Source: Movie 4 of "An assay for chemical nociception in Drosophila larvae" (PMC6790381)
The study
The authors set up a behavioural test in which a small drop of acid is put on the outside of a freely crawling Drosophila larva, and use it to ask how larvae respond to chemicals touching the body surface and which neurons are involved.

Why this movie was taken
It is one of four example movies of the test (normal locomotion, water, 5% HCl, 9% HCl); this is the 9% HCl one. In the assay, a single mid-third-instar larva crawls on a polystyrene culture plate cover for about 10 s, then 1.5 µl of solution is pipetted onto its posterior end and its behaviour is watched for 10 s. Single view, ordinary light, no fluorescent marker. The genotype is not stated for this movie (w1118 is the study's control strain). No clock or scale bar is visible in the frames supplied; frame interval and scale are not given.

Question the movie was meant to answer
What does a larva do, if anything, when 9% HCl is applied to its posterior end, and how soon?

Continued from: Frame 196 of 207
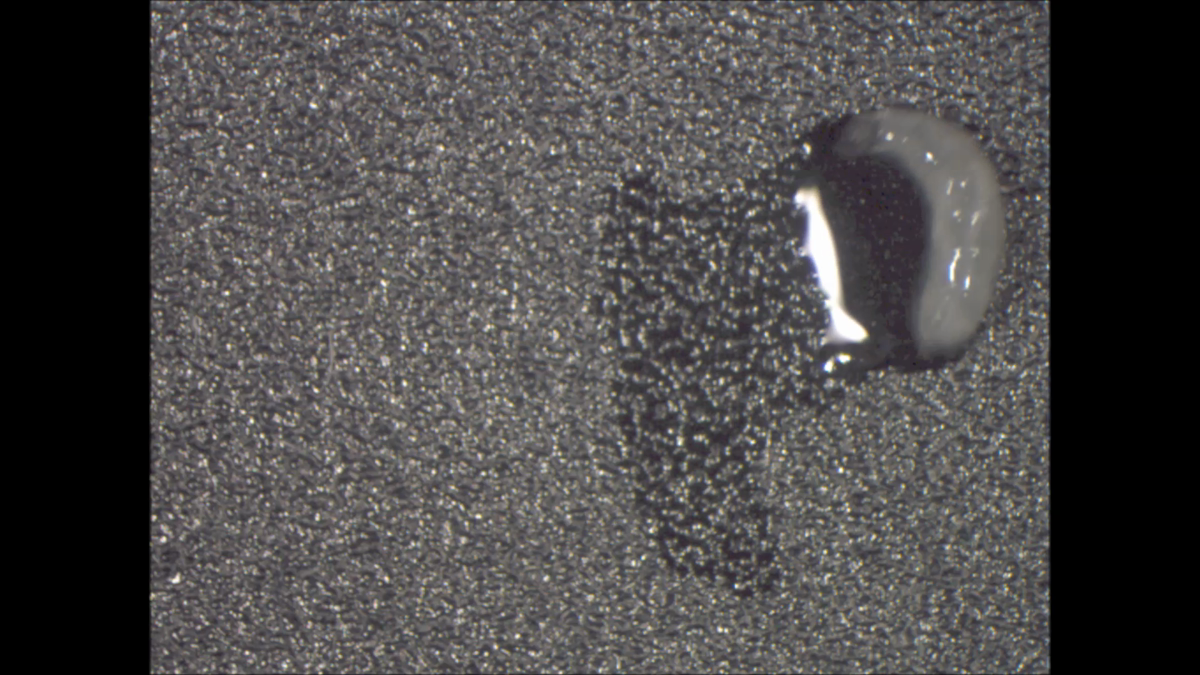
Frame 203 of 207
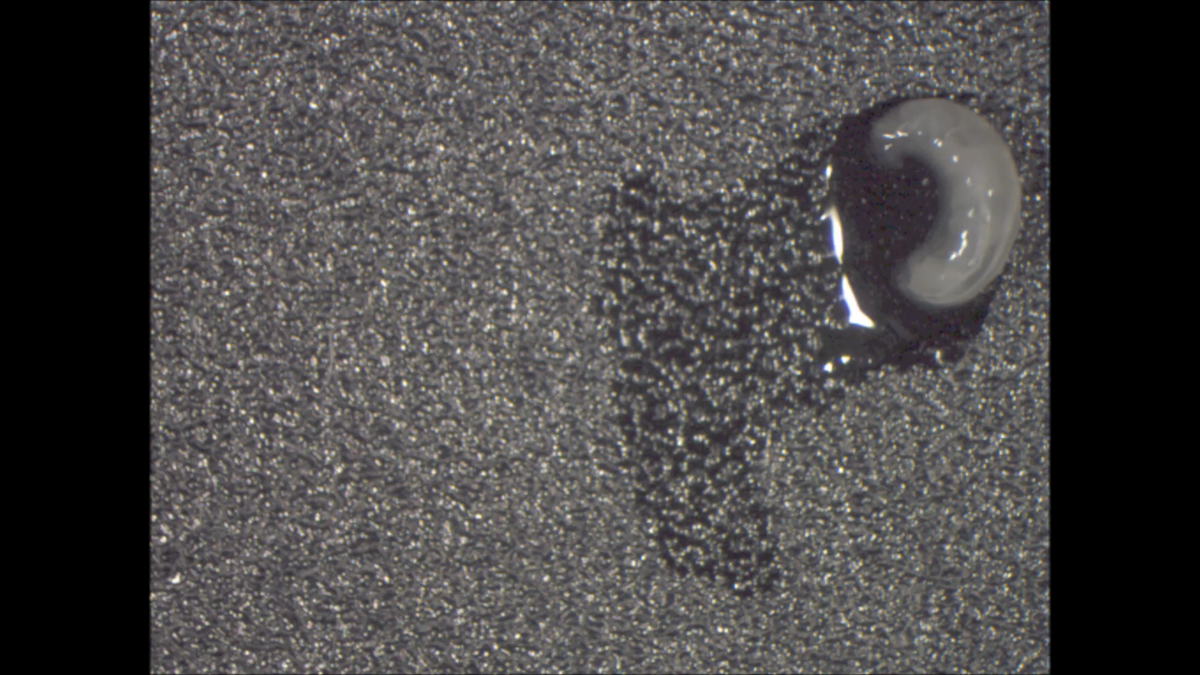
The larva snaps back into a tight C-bend within about three frames, so the preceding loosening was another fluctuation and not the end of the escape. The tail curls inward by most of a body width between frames 196 and 199, while the head retracts slightly and hooks inward. Longitudinal muscles along the inner flank are probably contracting strongly at both ends while the outer flank stretches.

The paired lines seen on the inner edge and then the middle of the tail at frames 195 to 196 carry on to the outer half at frame 198 and lie clearly along the outer flank of the rear body by frame 199. They are probably the tracheae, so the dorsal surface has crossed to the convex side again, roughly 25 frames after frames 173 to 175, in an equally short passage. That is about a third full turn since frames 107 to 112. Stretched outer cuticle could strengthen the lines but would not explain their steady shift.

Frames 199 to 202 repeat one image, so they cannot show a pause. The next new image, frame 203, differs only a little, so the roll may be slowing, with liquid still around the animal.

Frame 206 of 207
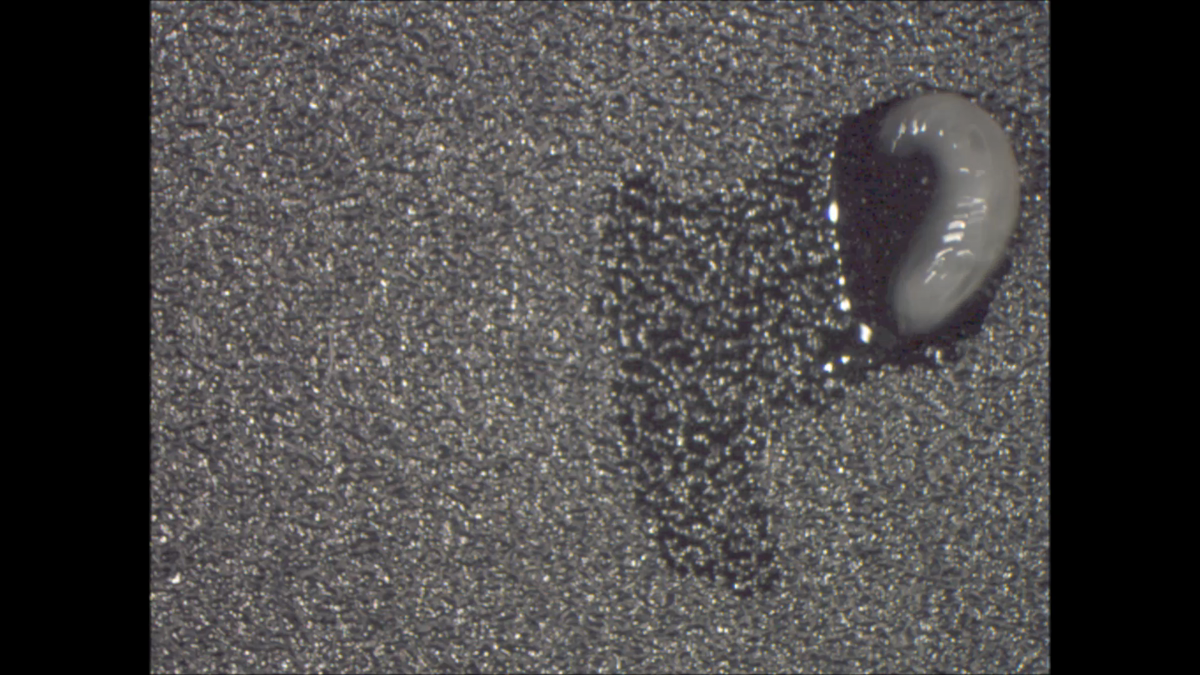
The larva loosens the C-bend again, still in escape posture. It changes only slightly between frames 203 and 205. Then its tail swings outward and lengthens to a blunt point near the liquid's edge by frame 206, while the head stays hooked. Inner-flank longitudinal muscles in the rear segments are probably relaxing fastest.

Rotation probably continues slowly, but the evidence is weak. The tracheal lines on the outer flank of the rear body grow fainter without quite disappearing, and broad segmental glints line the upper surface, somewhat as when the lines faded around frames 177 to 180. Unbending could also smooth out stretched cuticle and tilt the glints, and the convex edge does not advance.

Liquid still fills the curve as the movie ends, with no escape crawling seen. Overall, 9% HCl drew an immediate withdrawal, then about 50 frames later a lasting bend with about three turns of rolling, consistent with delayed nociceptor drive. In the study's water example the larva instead uncurls its head and crawls away without a C-bend, and in the 5% HCl example a C-bend comes about 95 frames after contact. These single animals support a role for acid but cannot prove it.

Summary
The larva is a pressurised muscular tube whose nerve cord selects movement programs by choosing which body-wall muscles contract. Before stimulation it only head-casts, with its tail planted (frames 1–49). Acid reaches the tail between frames 49 and 51. By frame 57 the larva has withdrawn its head and hunched, becoming about a quarter shorter, and it then holds a shallow bend and extends again (frames 62–88). It stays nearly still until about frame 102, then abruptly forms a tight C-bend (frames 103–106), probably by contracting longitudinal muscles along one flank. Its tracheae lie on the convex flank at frames 107–112, 141–146, 173–177 and 199–205, crossing from the concave to the convex side between (138–141, 170–174, 195–199). It therefore makes about three turns at roughly 25–34 frames each, probably as contraction passes around the circumference. The bend loosens and tightens repeatedly but persists to frame 206, still in liquid. From other work, class IV nociceptors and Basin and Goro neurons can drive rolling (PMC13615696), and acid rolling needs Ppk channels of class IV neurons (PMC9626565) and may need other sensory classes (PMC13348479); none is visible here.

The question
After 9% HCl reaches its tail, this larva first hunches within about 7 frames (51–57), then forms a tight C-bend about 52–55 frames after contact (103–106). Rotation starts with that bend or just after it (by frames 106–112), and the first crossing of the upper surface clearly followed during rolling is at frames 138–141. Rolling may slow after frame 199, where repeated images hide the motion, and no escape crawling appears. The movie shows the behaviour and its order clearly but gives no delay in seconds. About 30 frames per second is a guess: the study's water example runs about 284 frames past contact, fitting a 10 s watch at about that rate. The C-bend would then begin after roughly 1.8 s and each turn last about 1 s, against 1.6–1.7 s in second-instar larvae under a microscope (PMC13615696). One larva cannot show that acid specifically caused the rolling, although the water example shows no C-bend.

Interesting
The larva responds in two phases separated by near-stillness (frames 51–62, then 103 onward). The 5% HCl example also hunches on contact and then bends, but only about 95 frames later. Early touch or cooling and later acid penetration could act on different neurons, with stronger acid reaching threshold sooner. The phases are clear; their cause, and the dose effect from one animal each, are guesses. Comparing many larvae on water and graded HCl, imaging calcium in class III and IV neurons and silencing each class would test it.

The rolling larva carries its drop along, leaving only a wet trail (frames 150, 182, 206). It travels about four body widths in about three turns, under half of no-slip rolling. Rolling may therefore fail to remove a small wetting drop and prolong acid exposure. The dragging is clear; the consequence is uncertain. Dyed, pH-sensitive drops of different volume or surface tension would test it.

The C-bend opens widest around frames 130, 163 and 193–195, once per turn, just before or as the tracheae come up on the concave side. Smaller openings near frames 178 and 206 follow their passage over the convex side. Since contraction peaks in the inner curve as it passes from ventral to lateral to dorsal muscles (PMC13615696), dorsal and ventral muscles might bend the body unequally. The timing is fairly clear; the cause is a guess. Faster imaging of muscle calcium with tracked body rotation, across many larvae, would test it.

